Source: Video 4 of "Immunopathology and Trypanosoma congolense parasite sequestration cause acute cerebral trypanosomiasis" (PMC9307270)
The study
The authors infect C57BL/6J mice with T. congolense, a trypanosome that lives in the bloodstream, and use intravital microscopy to examine parasites in the blood vessels of several organs, comparing two strains.

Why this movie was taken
It belongs to the survey of parasite behaviour in vessels of different organs. It shows a pancreatic arteriole in a living, anaesthetised mouse at day 6 after infection with strain 1/148, not perfused and with blood flow unblocked. Hoechst labels DNA of both host cells and parasites (nucleus and kinetoplast); 70 kDa FITC-Dextran labels the intravascular space, where unlabelled parasite bodies and red blood cells can be seen by contrast. The caption gives no colour key; the display is red and yellow, presumably dextran red and Hoechst yellow. Single panel. The printed clock runs from 00:00 to 00:29, with no unit (probably min:s). There is a scale bar, but its length is not stated.

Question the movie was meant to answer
Are parasites visible in this arteriole under flow, and if so, do they travel with the blood or stay in place?

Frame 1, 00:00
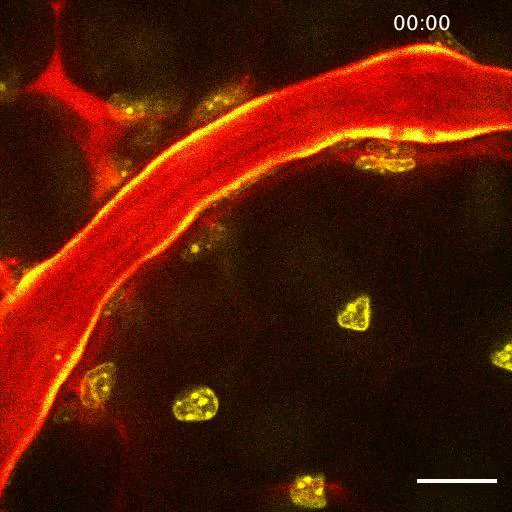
This arteriole carries blood through the pancreas between acinar cells, whose rounded nuclei show the bright Hoechst-stained chromocentres typical of mouse DNA. Dextran fills its plasma and also marks narrower vessels beside it, probably capillaries. The wall is traced by a bright line with two short gaps at the bend. The line continues the dextran intensity scale and needs no Hoechst, so its likeliest source is cell-poor plasma: in other small arteries, flow moves red cells off the wall and leaves such a layer (PMC5864934). Autofluorescent elastic lamina in the dextran channel could add to it.

In other work, T. congolense attaches to endothelium by its flagellum (PMC11865532) and so resists being swept along. At day 6 of infection with strain 1/148, with flow intact, the experiment asks whether parasites here ride the blood or hold to the wall. An attached parasite should stay in place while blood passes.

Blood is probably moving fast now: the lumen shows faint lengthwise streaks rather than distinct red cells, as expected when cells outrun the scan. One small, compact Hoechst spot lies in the lumen close to the wall, far smaller than the host nuclei, with a fainter, softer spot about a third of an acinar nucleus length away along the vessel. A kinetoplast and nucleus would look like this pair, and the unsmeared compact spot hints at a slow or anchored cell. No body outline confirms it, and a single frame cannot show whether it stays.

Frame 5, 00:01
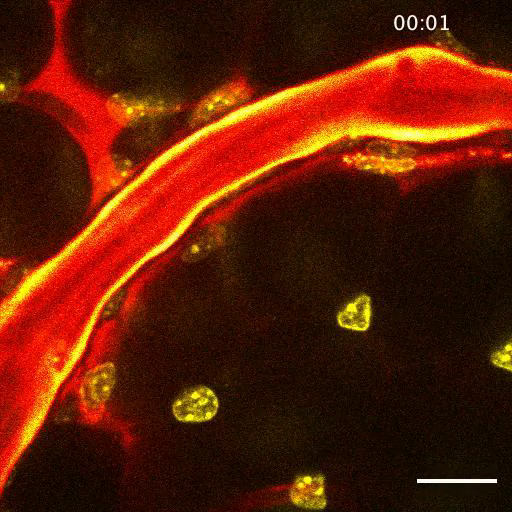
Blood keeps flowing through the arteriole, as its lumen still shows lengthwise streaks, now stronger, with no resolvable red cells. The small Hoechst spot near the wall remains almost where it was, beside small dark patches in the dextran that could be part of an unlabelled body. A freely carried cell should have been swept away, so this favours a tethered parasite, though an attached host cell or debris remains possible. At the bend, a second compact dark body now excludes dextran beside the opposite wall. It could be a parasite, red cell or platelet, and one view cannot show whether it is held there.

The chromatin pattern in acinar nuclei has shifted while their positions have not, so the plane has probably moved slightly in depth. That could explain why the wall line is broader and its gaps have closed, and why neighbouring small vessels look fuller, without invoking vasoconstriction. The dark band outside the line is probably unlabelled smooth muscle.

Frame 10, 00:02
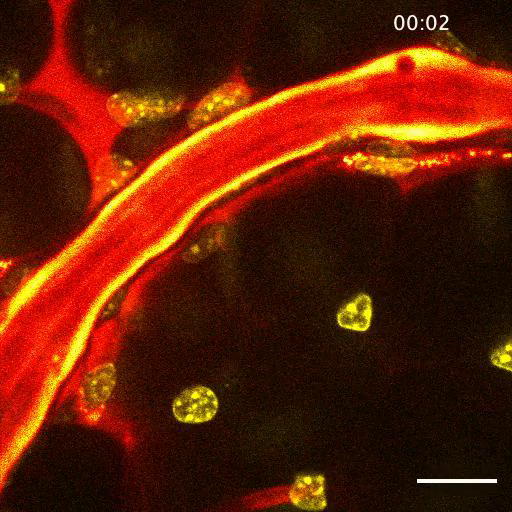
Two small bodies now stay put at the arteriole wall while blood streams past, which strengthens the case for attachment. The dark body at the bend keeps its position and excludes dextran more sharply, and fast flow still draws the lumen into streaks. It is nearly half as wide as an acinar nucleus, which is broad for a slender trypanosome cut across, so a stuck red cell, a platelet clump or a bulging wall cell fits at least as well. It shows no Hoechst spot or flagellum. The Hoechst spot near the opposite wall has not moved either, though the dark patches beside it have faded, either because its body shifted or because the plane did. The acinar and perivascular nuclei show new chromatin detail, which favours another small depth change.

The bright wall line grades into the lumen and surrounds the dark body, which supports dextran-rich, cell-poor plasma along the wall. A sheet of elastic lamina would not be expected to wrap a body lying in the lumen.

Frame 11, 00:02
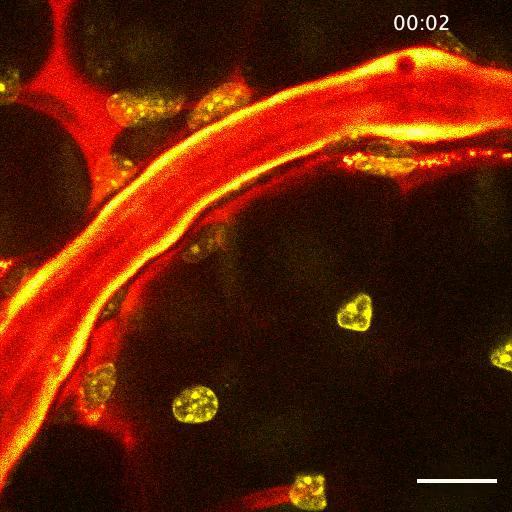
The arteriole shows no new biology here. The clock still reads 00:02, and even the flow streaks and fine grain in the lumen repeat, so this is almost certainly the same scan shown twice. Blood carrying fresh red cells would have redrawn those streaks. The unchanged dark body at the bend and the unchanged Hoechst spot near the opposite wall therefore add nothing to the case for attachment, and the repeated streaks do not mean that flow has stopped.

Just outside the wall at the bend, an elongated host nucleus sits among dextran-bright granules that continue in a beaded row along the vessel. These could be vesicles in a perivascular macrophage that has taken up leaked dextran, though autofluorescent granules would look similar. They lie outside the lumen, so they are not evidence of parasites in the blood.

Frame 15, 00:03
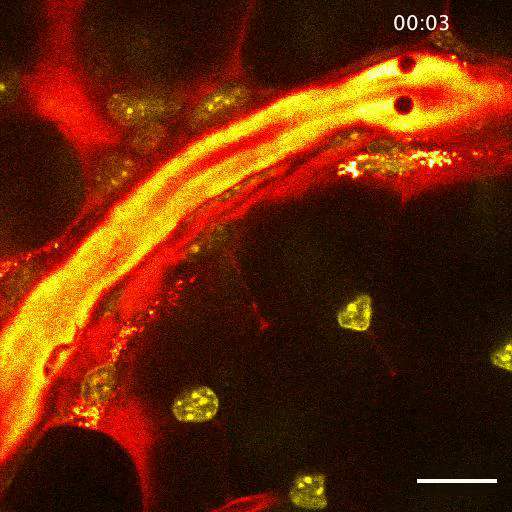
The arteriole now shows three candidate attached bodies while blood still streams past in lengthwise bands. The dark body at the bend keeps its place, and a second sharp, round one excludes dextran across the lumen from it. The second probably came into focus rather than arrived, because nuclei and granules outside the vessel changed just as abruptly between these two scans. Where the Hoechst spot sat, a thin, curved, dextran-poor outline now hugs the wall, several times narrower than the round bodies. It could be a bent trypanosome with the DNA spot belonging to it, though a bulging endothelial cell also fits, and the spot itself is no longer distinct.

The focal plane has clearly shifted: acinar nuclei hold position with different chromatin, while neighbouring vessels and perivascular granules appear or broaden. The lumen therefore probably looks narrower because the section lies nearer its roof or floor, not because smooth muscle contracted. Such a cut would also widen the bright bands, supporting a cell-poor plasma layer, and means the second body may touch the wall above or below the plane.

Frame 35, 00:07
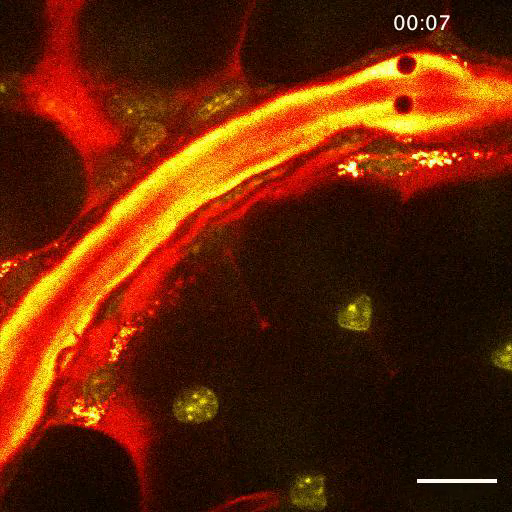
A slender body at the arteriole wall changes shape from scan to scan while blood passes and the tissue around it changes little. The curved outline shrinks from a long hook to a small tight one by 00:05, then lengthens into a hook again by 00:07, always at the same stretch of wall. Meanwhile the two round bodies at the bend keep their size and place, so depth alone is a poor explanation. A trypanosome held at the wall and bending in the stream fits better than a fixed endothelial fold, although no flagellum is seen and small tilts of the section remain possible.

The lumen's streaks are repeatedly redrawn, ending with a dextran-poor core between dextran-rich layers along both walls. This fits red cells crowding mid-stream, although depth changes also alter the bands.

The round bodies are fixed rather than carried, but their identity is uncertain. Both stay round, without flutter or downstream stretching, and are too broad to match the slender body in cross-section. Adherent red cells or platelets, or wall tissue projecting into the lumen, fit better, and neither shows a Hoechst spot. No freely travelling parasite is resolvable, which fast flow could hide.

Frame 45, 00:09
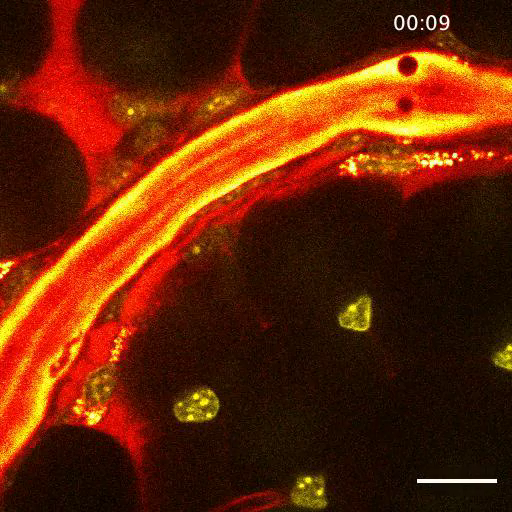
The arteriole keeps blood moving, its streaks redrawn and now split into several fine lanes, while three structures resist being carried off. The most informative is the curved outline on the wall: over about two seconds it goes from a small hook to an S and then to a longer, looped body edged by dextran, projecting into the lumen without moving downstream. The round bodies at the bend stay recognisable at the same sites, so a thin, bending trypanosome held at the wall is the best reading. A compact bright dot now lies at the looped body's free end; it probably carries Hoechst signal, as a kinetoplast or nucleus would, but a glimpse of plasma is not excluded.

The focal plane is drifting too, since acinar nuclei sharpen in place, so part of this reshaping could be different slices through a still object.

At the bend, the body nearer the outer wall stays broad and crisp while its neighbour shrinks and fades. Depth-limited or tapering cells would do this, which weakens the idea of tissue posts spanning the lumen. Neither is displaced, so both are probably attached.

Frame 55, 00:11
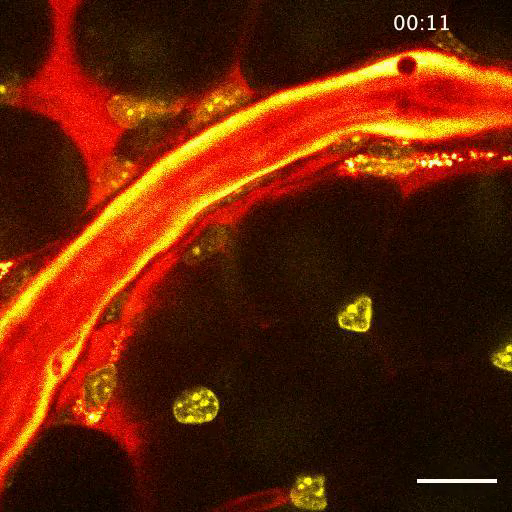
The wall-associated bodies still resist blood flow. The looped body loses much of its visible length within about a second and ends as a small, dextran-rimmed outline at the same stretch of wall. A trypanosome held at one end could do this by swinging its free part out of the plane. However, nuclei outside the arteriole gain chromatin detail without moving, so a depth shift could account for some or all of it.

At the bend, the body near the outer wall stays dark and round, while its neighbour fades to a smudge in place. That is loss of focus rather than detachment, since nothing moves downstream. Blood's fine lanes give way to a broader core between dextran-rich margins, as expected if red cells and plasma keep redistributing under flow.

The broad dextran areas between acini, which I called probable capillaries, show no red-cell shadows and border perivascular nuclei. Leaked dextran in connective tissue now seems likelier.

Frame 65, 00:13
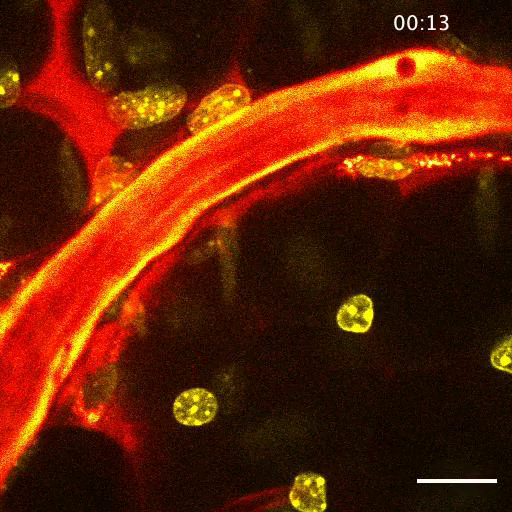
Blood keeps streaming through the arteriole, its lengthwise bands redrawn, while the same wall sites stay occupied. The inner body at the bend, faint before, darkens again in the same place and then fades once more. This supports my earlier reading that it drops out of focus rather than detaching. The body near the outer wall never moves, but its dark centre partly fills with dextran signal at the end, as expected if the section now passes nearer its edge.

Farther along, the small dextran-rimmed outline lengthens into a narrow hook and then becomes a slim slit lying along the wall. A tethered trypanosome changing posture could do this, but a changing slice through a still cell or endothelial fold could too. Several perivascular nuclei sharpen or appear together, so the plane has clearly shifted in depth. I therefore cannot count this reshaping as swimming. Attachment gains support, but the parasite identification does not, because no body shows a paired nucleus and kinetoplast.

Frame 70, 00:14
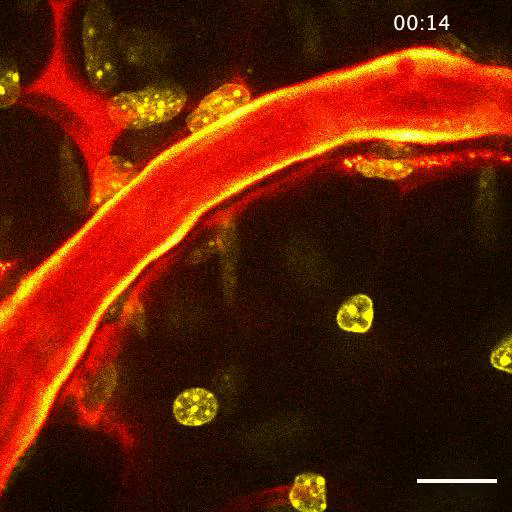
The arteriole still carries blood, but the section through it has changed: the lumen looks slightly wider, its streaks blur into a more even dextran signal, and the broad bright margins collapse into thin, crisp lines. Perivascular nuclei stay in place, so this is probably a cut nearer the vessel's midplane rather than dilation. A plasma layer on the wall would look broad when the cut grazes it and thin when the cut crosses it, so this change fits cell-poor plasma; autofluorescent elastic lamina could still contribute to the thin line.

At the bend, the body near the outer wall fades to a faint shadow in place, more like focus loss than detachment. It now sits at the inner edge of the thinned margin, as expected if it was seen most clearly against bright near-wall plasma.

The slit farther along vanishes as the wall line smooths. Because the surrounding tissue has changed with it, this says only that the slender body is out of the plane; it neither favours a fold nor shows a parasite leaving.

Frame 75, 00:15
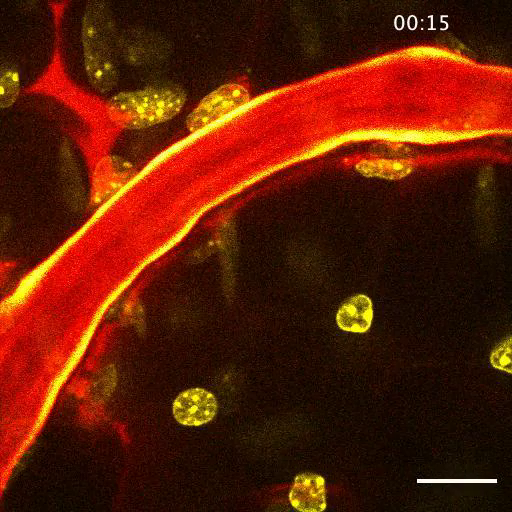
The arteriole keeps blood moving: the nearly even lumen breaks up again into several fine lengthwise lanes, as expected when fast red cells displace dextran-labelled plasma. The wall line barely changes while the central pattern is redrawn. A steady cell-poor layer next to the wall would behave this way, because red cells rarely enter it, and its brightness needs no Hoechst. A fixed wall structure such as elastic lamina is less needed but not excluded.

The body at the bend has now faded into a diffuse shadow, so no sharply outlined attached cell remains. Nothing is seen leaving downstream. The perivascular granules blur into a smooth band beside nuclei that stay in place, so loss of focus explains the fading better than detachment, although a release between scans cannot be excluded.

Beyond the bend, small Hoechst spots persist beside a hazy patch near the inner wall. Parasite DNA is possible, but chromocentres in an out-of-focus endothelial nucleus fit at least as well, and would stay put under flow without any parasite.

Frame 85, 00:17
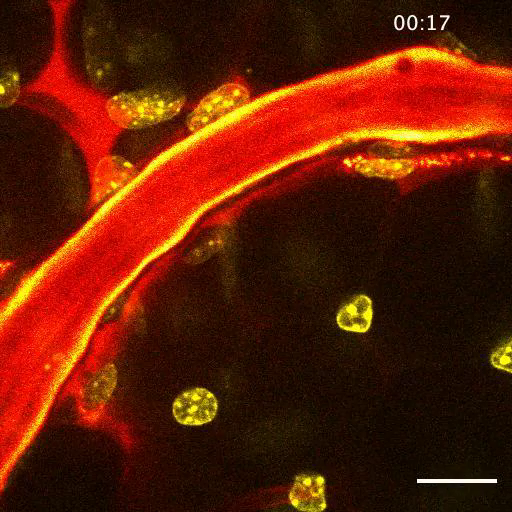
The arteriole's round body at the bend has stayed put throughout. It darkens again in exactly the same place, next to the outer wall, just as the perivascular granules across the lumen sharpen and the wall line broadens, so the section has returned to an earlier depth. That removes the release I had left open when the body faded. An attached cell or a fixed bulge of the wall would both reappear this faithfully, and it still shows no DNA.

Farther along the inner wall, where the slender body lay, two small Hoechst spots stand in the lumen from 00:16: a compact one and a larger, softer one about a third of an acinar nucleus length away. By 00:17 the compact spot has shifted less than its own width while blood redraws its lanes, and its partner blurs. A kinetoplast and nucleus of a wall-held parasite would look like this. The arrangement resembles the pair at 00:00, so one retained cell is plausible. Chromocentres in an obliquely cut endothelial nucleus remain possible, since no body outline or flagellum is visible.

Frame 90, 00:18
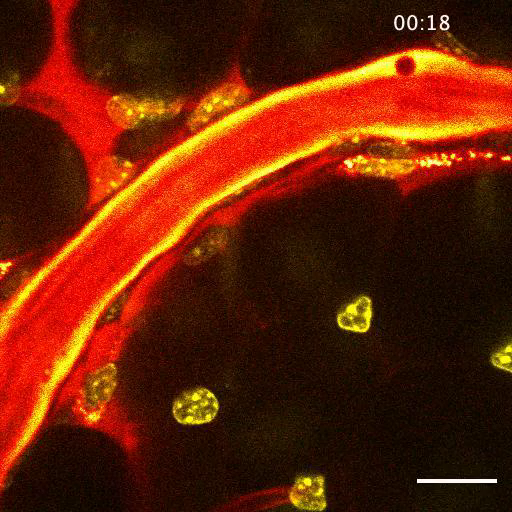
The arteriole keeps carrying blood, its plasma lanes redrawn, but the clearest change is a section nearer its roof or floor: nuclei change chromatin detail in place while both wall bands broaden.

That cut makes the round body at the bend easier to read. It is now darkest and sharpest where the bright band surrounds it, whereas a moment ago it was a faint shadow at the band's luminal edge. The band is most simply dextran-rich plasma beside the wall, so the body lies within the near-wall layer and displaces that plasma. An attached cell or a rounded protrusion of the wall would do this; it shows no DNA and does not change shape, so I cannot choose between them.

Along the inner wall, the compact Hoechst spot persists dimly, close to where it was, while its softer partner merges into the broadened band. It resists flow, but the case for a kinetoplast-nucleus pair gets no stronger.

Outside, a second granule cluster sharpens at one end of a perivascular nucleus, supporting macrophages that have taken up leaked dextran.

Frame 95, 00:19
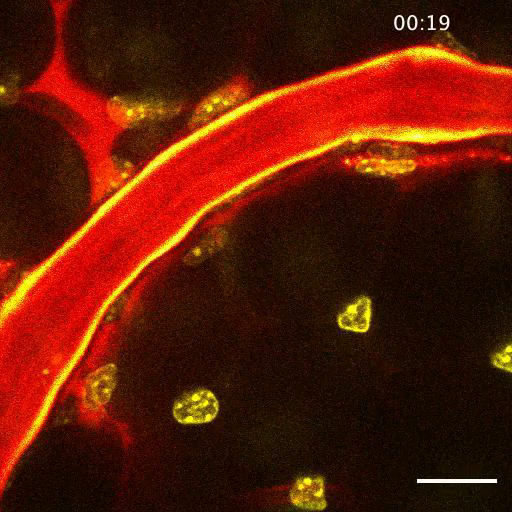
Blood still fills the arteriole with fine, redrawn lanes, and two small Hoechst spots now stand out in the plasma near the inner wall. The compact spot has hardly moved since the last view, and its larger, softer partner reappears beside it. Both lie slightly inside the thin wall line, with dextran between. A flattened endothelial nucleus should hug the wall in such a cut, so I gave that reading too much weight. A wall-held trypanosome now fits better, the compact spot as kinetoplast and the softer one as nucleus, although no body outline or flagellum shows what holds it. An attached leukocyte or platelet clump carrying DNA is not excluded.

The section has probably returned toward midplane: wall bands thin and perivascular granules fade while nuclei stay put. The round body at the bend vanishes as its broad plasma band narrows. A body attached nearer the vessel's roof or floor would drop out of such a cut, so its disappearance is not a release.

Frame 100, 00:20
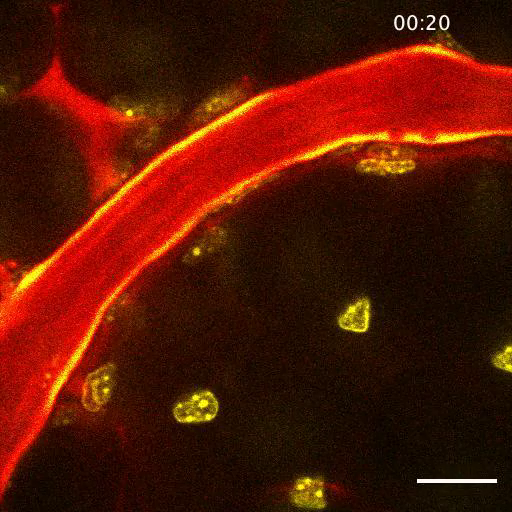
The near-wall plasma of the arteriole is now seen in its thinnest form, while blood keeps redrawing lanes mid-stream. Along the inner wall at the bend, two short, sharp gaps interrupt the bright line, at almost the same places as at 00:00, with dimmer dextran inside them. Small fixed objects that partly displace the plasma layer would do this, such as bulging endothelial cells or adherent platelets; parasites are possible, but no DNA marks them. Part of the outer wall keeps only a thin, dimmer dextran rim, so the plasma layer is thinner or less well focused there. Granular chromatin just outside the inner line probably belongs to an elongated wall-cell nucleus.

The section has shifted again: perivascular granules vanish and nuclei change detail in place, so the shrinking dextran patches do not show drainage.

Inside the lumen, both Hoechst spots dim but stay within about a spot's width of their former sites. A wall-held trypanosome still fits, but without a visible body its identity remains unproven.

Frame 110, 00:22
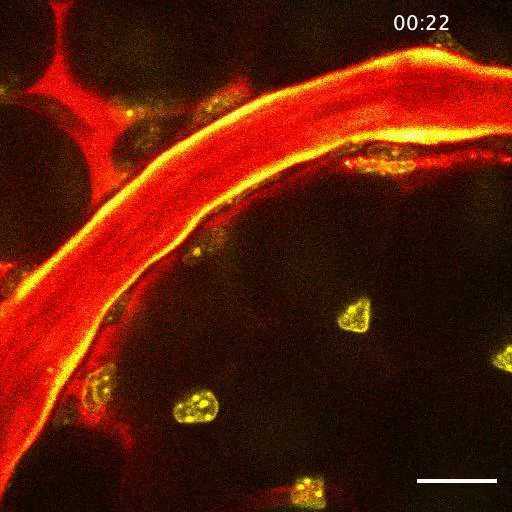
The tissue around the arteriole has shifted in depth again, while the compact Hoechst spot stays in the lumen near the inner wall under continuing flow. Between 00:20 and 00:21 it moves about half a spot width along the wall, although nearby nuclei keep their positions, and it then nearly holds there. A tethered trypanosome wobbling in the stream could do this, but a changing slice through a fixed cell could too. A faint, softer spot is still detectable farther along the wall, somewhat more distant from the compact one by 00:22. That is compatible with a flexing cell, but it is too dim to make the kinetoplast-nucleus pairing firmer.

Most of the change comes by 00:22: both wall bands thicken, the inner wall's gaps close, and the perivascular granules return. Dextran also broadens outside the arteriole, with an unlabelled layer, probably smooth muscle, between it and the wall line. Its return with familiar structures suggests a re-imaged plane rather than sudden leakage. Repeated shifts like this probably come from breathing or gut movement. No freely travelling parasite can be resolved.

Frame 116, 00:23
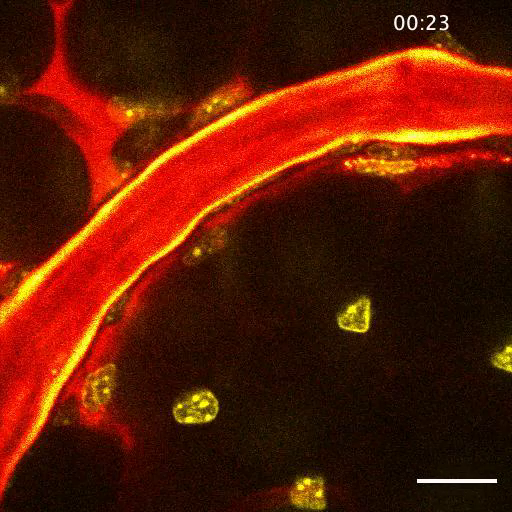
Blood keeps streaming through the arteriole, its plasma lanes redrawn, while the compact Hoechst spot stays beside the inner wall. The spot shifts about half its own width, mostly across the flow toward the wall, while nearby nuclei hold position. A freely carried cell would have left downstream, so the spot is still best read as attached. A tethered trypanosome swaying could make this step, as could a new slice through a fixed cell. Because the wall band beside it also broadens, the spot may only look closer to the wall. A faint softer spot lies again about a third of an acinar nucleus length along the vessel, as a nucleus would beside a kinetoplast, but no flagellum identifies the cell.

At the bend, the small dark body returns faintly at its old site. It lies mostly in dextran-filled plasma, at the luminal edge of the bright near-wall layer, which fits an attached cell or a wall bulge projecting into the blood. The outer band also extends farther along the vessel as wall thickness and granule sharpness change, so another depth shift probably contributes.

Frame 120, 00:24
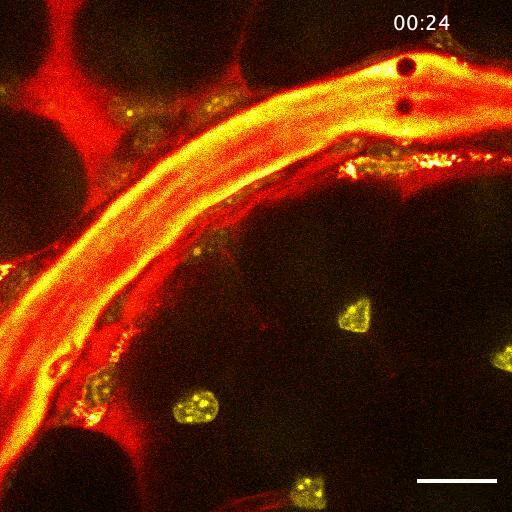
The section through the arteriole has moved nearer its roof or floor. The wall bands broaden and perivascular granules and interstitial dextran reappear together while nuclei stay in place, so sudden leakage is unlikely.

Two sharp, round, dextran-poor bodies return at their familiar sites at the bend. The inner one is surrounded by bright lumen signal away from both margins, as expected if this cut grazes the cell-poor plasma over the vessel's roof or floor and the body is held there. Neither shows Hoechst signal. The lengthwise bands in the rest of the lumen lie on the same dextran scale as plasma, so they are still best read as lanes of plasma and red cells in flow.

The best link is farther along the inner wall, where the looped outline reappears at nearly the same place as the compact Hoechst spot. The two are therefore probably depths of one structure: a tethered trypanosome with its DNA, or less likely a bulging endothelial cell with its nucleus. A small dot lies within the loop, but dextran could produce it, so no kinetoplast-nucleus pair is established. The persistence supports attachment more than identity.

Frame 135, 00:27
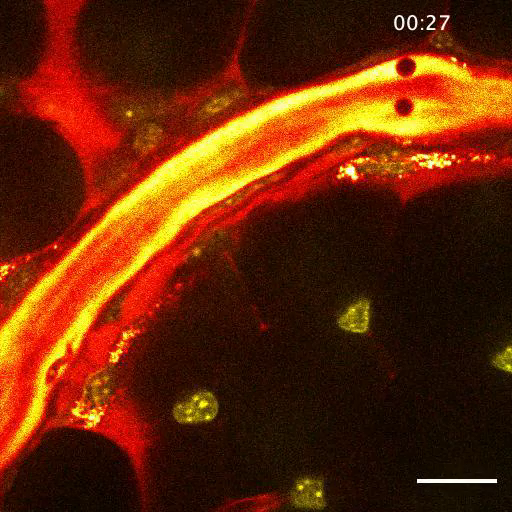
Blood is clearly flowing through the arteriole: its lanes are redrawn at each clock second and end as a broad dimmer core between widened bright margins. Nearby nuclei and granules change far less than in earlier shifts, so a fixed wall structure cannot explain the changing bands. Cell-poor, dextran-rich plasma around a red-cell-rich core fits.

Both round bodies at the bend hold position, and the inner one sharpens as bright plasma surrounds it. Both are fixed to the wall, but neither shows DNA or a flagellum.

Farther along, the slender body straightens from a hook to an S by 00:25, lies along the wall as a long, narrow loop at 00:26, and draws up into a small outline at 00:27 without leaving its site. With the surrounding tissue relatively steady and the outer round body unchanged, an attached trypanosome flexing is now the best explanation. Its free end carries a small dot that could be DNA or plasma. Small depth changes through an endothelial bulge remain possible but would have to produce these shapes in almost the same section.

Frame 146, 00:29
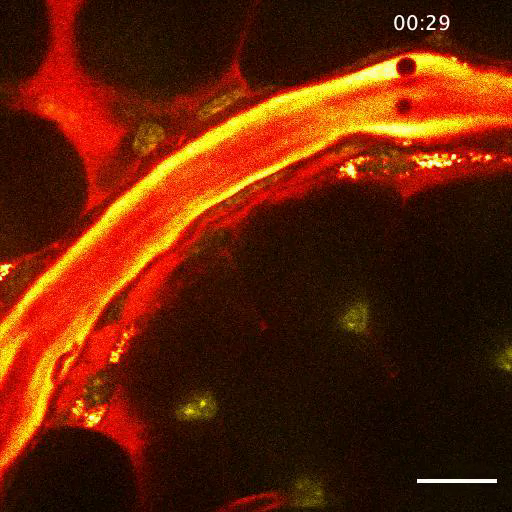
The arteriole ends the movie with blood still flowing and the same three structures held in place. The dim, probably red-cell-rich core first passes between the two round bodies at the bend, then spreads across the inner one without carrying it off. The inner body looks smaller and softer, while the outer one stays crisp. Both fit attached cells, but neither shows DNA or a flagellum.

Farther along, the small looped outline lengthens by 00:28, then becomes a narrow hook with bright plasma between it and the wall. A slender body arching off the endothelium would leave that gap, whereas a solid endothelial bulge would not, so a tethered trypanosome gains support; a fold trapping plasma remains possible. Acinar nuclei dim in place, so a depth shift may cause some of this reshaping, and it cannot count as swimming.

Overall, the movie supports attachment under flow more firmly than parasite identity. Freely carried parasites could have passed too fast to resolve.

